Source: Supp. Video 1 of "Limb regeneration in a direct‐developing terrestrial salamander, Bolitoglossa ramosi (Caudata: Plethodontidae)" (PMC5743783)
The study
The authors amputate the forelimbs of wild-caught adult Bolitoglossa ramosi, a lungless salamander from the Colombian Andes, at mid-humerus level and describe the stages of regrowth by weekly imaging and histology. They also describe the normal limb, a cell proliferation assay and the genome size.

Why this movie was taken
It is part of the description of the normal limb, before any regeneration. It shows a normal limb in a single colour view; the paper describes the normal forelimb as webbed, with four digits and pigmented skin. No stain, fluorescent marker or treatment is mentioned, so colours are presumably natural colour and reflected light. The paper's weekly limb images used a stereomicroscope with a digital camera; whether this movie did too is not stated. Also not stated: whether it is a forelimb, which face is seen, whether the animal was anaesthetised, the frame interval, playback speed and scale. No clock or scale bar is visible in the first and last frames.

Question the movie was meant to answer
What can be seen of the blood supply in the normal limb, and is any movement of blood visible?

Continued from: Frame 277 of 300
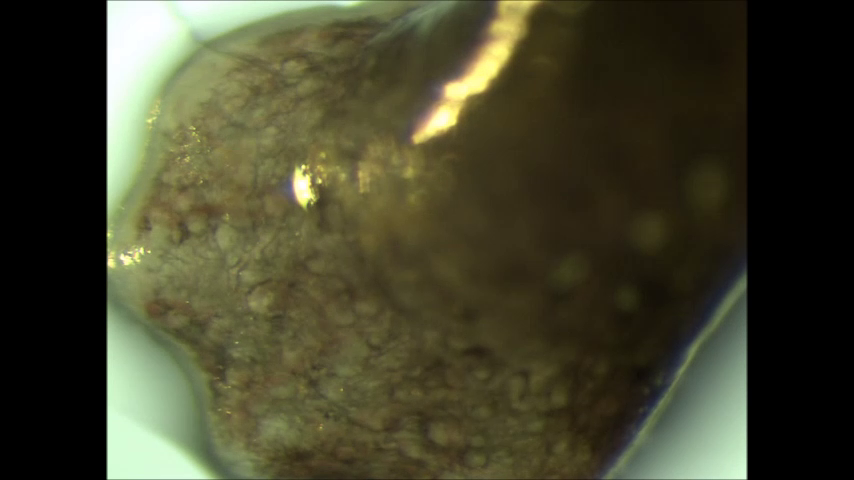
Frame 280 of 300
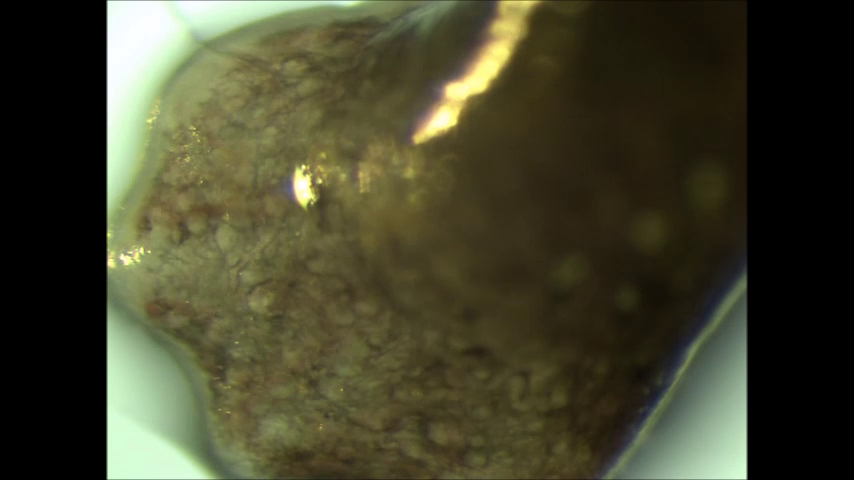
The limb stays at rest, and its superficial vessels show no detectable change in red-cell content over these three frames. The band between the upper and middle digits and the patch beside the middle digit tip look marginally more distinct, but this is no larger than the flicker between neighbouring pictures, so it does not indicate filling. The gland-like bodies, dark threads and glitter keep their places and spacing, which rules out any visible flexion or skin contraction.

So short a stretch may cover too little of a heartbeat to show a pulse, and the frame interval is unknown. The steady tint therefore fits capillaries with a constant red-cell content as well as it fits fixed pigment, and the interval adds nothing for or against the movement seen earlier at the edge of the upper digit.

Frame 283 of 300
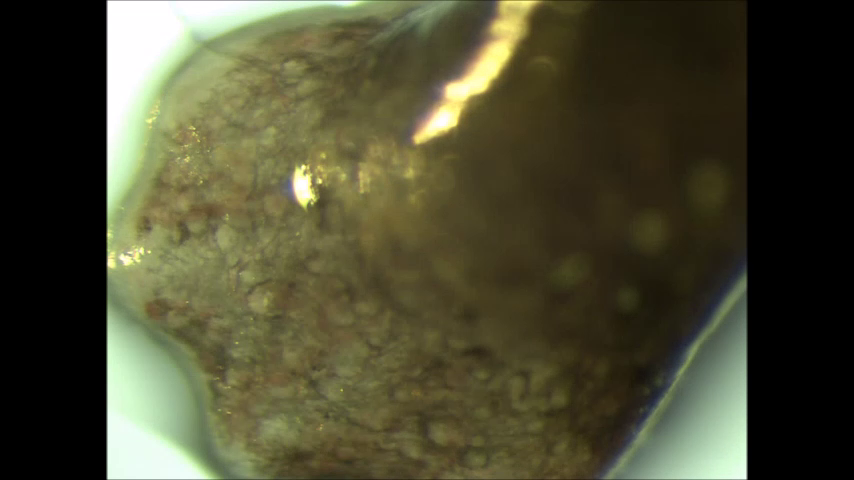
Red cells probably begin to refill the tip of the upper digit. A small patch of haemoglobin-like tint becomes distinct among the glitter there, at the start of the marginal track that carried tint earlier. The rest of the pad changes the other way: the whole view brightens by about a tenth, and the tint elsewhere, including the core of the band between the upper and middle digits, looks slightly paler. More light or a longer exposure would account for that general paling, but not for one patch growing redder against it.

The patch has appeared within three frames, so it would need to persist, or extend along the track, to count firmly as filling. The glands, dark threads and glitter keep their spacing, so the skin is neither contracting nor flexing.

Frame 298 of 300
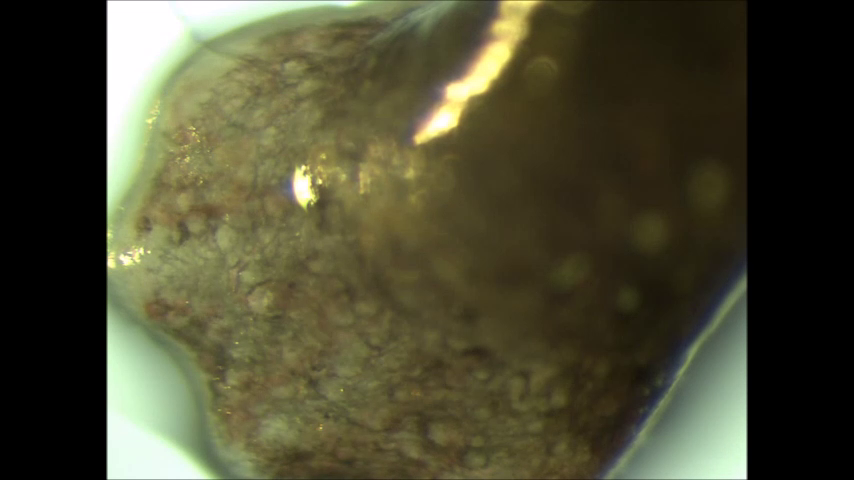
Blood refills the edge of the upper digit as the movie ends. The patch of haemoglobin-like tint among the glitter at the digit tip persists and strengthens, and a faint crescent then forms beyond it, just inside the clear rim, in the same place as the crescent at frame 4. Tint appears first at the tip and afterwards farther along the edge, so red cells again seem to enter from the tip and spread toward the upper border of the pad. Brightness and sharpness stay steady meanwhile, so this is not an effect of light or focus.

The band between the upper and middle digits stays in place and changes little. The gland-like bodies, dark threads and glitter keep their spacing, so the skin neither contracts nor pulses. Emptying and refilling of one marginal vessel without digit movement suits flow that varies over time, perhaps through changes in vessel tone or pressure, but the cause is not visible.

No single red cells can be followed, so speed in real units is unknown. Gas exchange across skin is general in plethodontids (PMC6191699), but the movie does not show what this vessel contributes to it.

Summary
The skin of this lungless salamander's hand or foot is both a covering and, in plethodontids generally, a respiratory surface (PMC6191699). Here a clear, probably epidermal rim borders mottled tissue containing rounded, gland-like bodies, dark threads and tracks with a haemoglobin-like tint (frames 4, 49, 130).

The limb stayed at rest throughout, with no digit flexion, skin contraction or regular pulse. The main event was at the outer edge of the upper digit. A crescent of tint just inside the rim advanced from the digit tip toward the upper border of the pad and thinned behind itself (frames 4–46). A remaining column then emptied in the same direction (frames 79–130), and the tip began to refill, followed by the edge (frames 283–298).

Other tracks varied while focus was steady. A streak on the far side of the middle digit strengthened by frame 169 and paled by frame 208, while the band between the upper and middle digits deepened by frame 208. Focus moved toward the thicker centre by frames 58–70 and back by frames 76–79, which explains some fading of the patch beside the middle digit tip. Brightening at frames 274–283 affected the whole view and was not biological. The thick proximal tissue hid any feeding vessels.

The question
The movie answers this largely. The superficial blood supply shows as tinted tracks just inside the clear rim, with a band between the upper and middle digits and a streak beyond the middle digit (frames 4, 130, 169, 298).

Movement of blood is visible, as columns of tint and not as single cells. Along the upper digit's outer edge, changes in tint travelled from the tip toward the upper border in every stretch tested between frames 4 and 271, more consistently than in skin away from the tracks. Weaker signs of the same sense of travel appeared along the margin from the middle digit toward the upper digit tip, and along the middle digit's other edge toward its own tip. Travel away from the tip would suit a draining marginal vein, but this is a guess. The column moved about one gland width (some 25 pixels) in roughly 10–20 frames; a new picture arrives only every third frame and no time scale is given, so true speed is unknown. In the band and streak the tint changed without a readable direction, and fixed pigment may add to it.

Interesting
1. One marginal vessel emptied and refilled without any movement of the digit (frames 4–130, 283–298). Intermittent perfusion through changes in vessel tone or pressure could do this. I am fairly confident of the movement, but not of the cause. In the climbing salamander Aneides vagrans, toe redness also changes with the blood held in digital sinuses, mainly around toe detachment (PMC11711880). Fast imaging with an intravascular fluorescent dextran, and a simultaneous heartbeat record, would test it.

2. The pad carries closely spaced rounded bodies separated by darker seams (frames 49, 70, 298). They are probably mucous glands, which are abundant on the sole in Bolitoglossa (PMC11711880) and could keep respiratory or clinging skin wet. I am moderately confident. Sections stained with Alcian blue and PAS would identify them. Whether the vessels near the edge serve gas exchange is less sure, since digital sinuses are reported in most salamanders without thinner epidermis over them (PMC11711880).

3. Fine dark branching threads run between the gland-like bodies (frames 130, 274, 298). They could be melanophore processes or small capillaries. I slightly favour melanophores, with low confidence, because the threads stayed fixed while the tinted tracks changed. Unstained sections would show melanin, endothelial labelling would show capillaries, and melanocyte-stimulating hormone should disperse pigment without altering vessel paths.

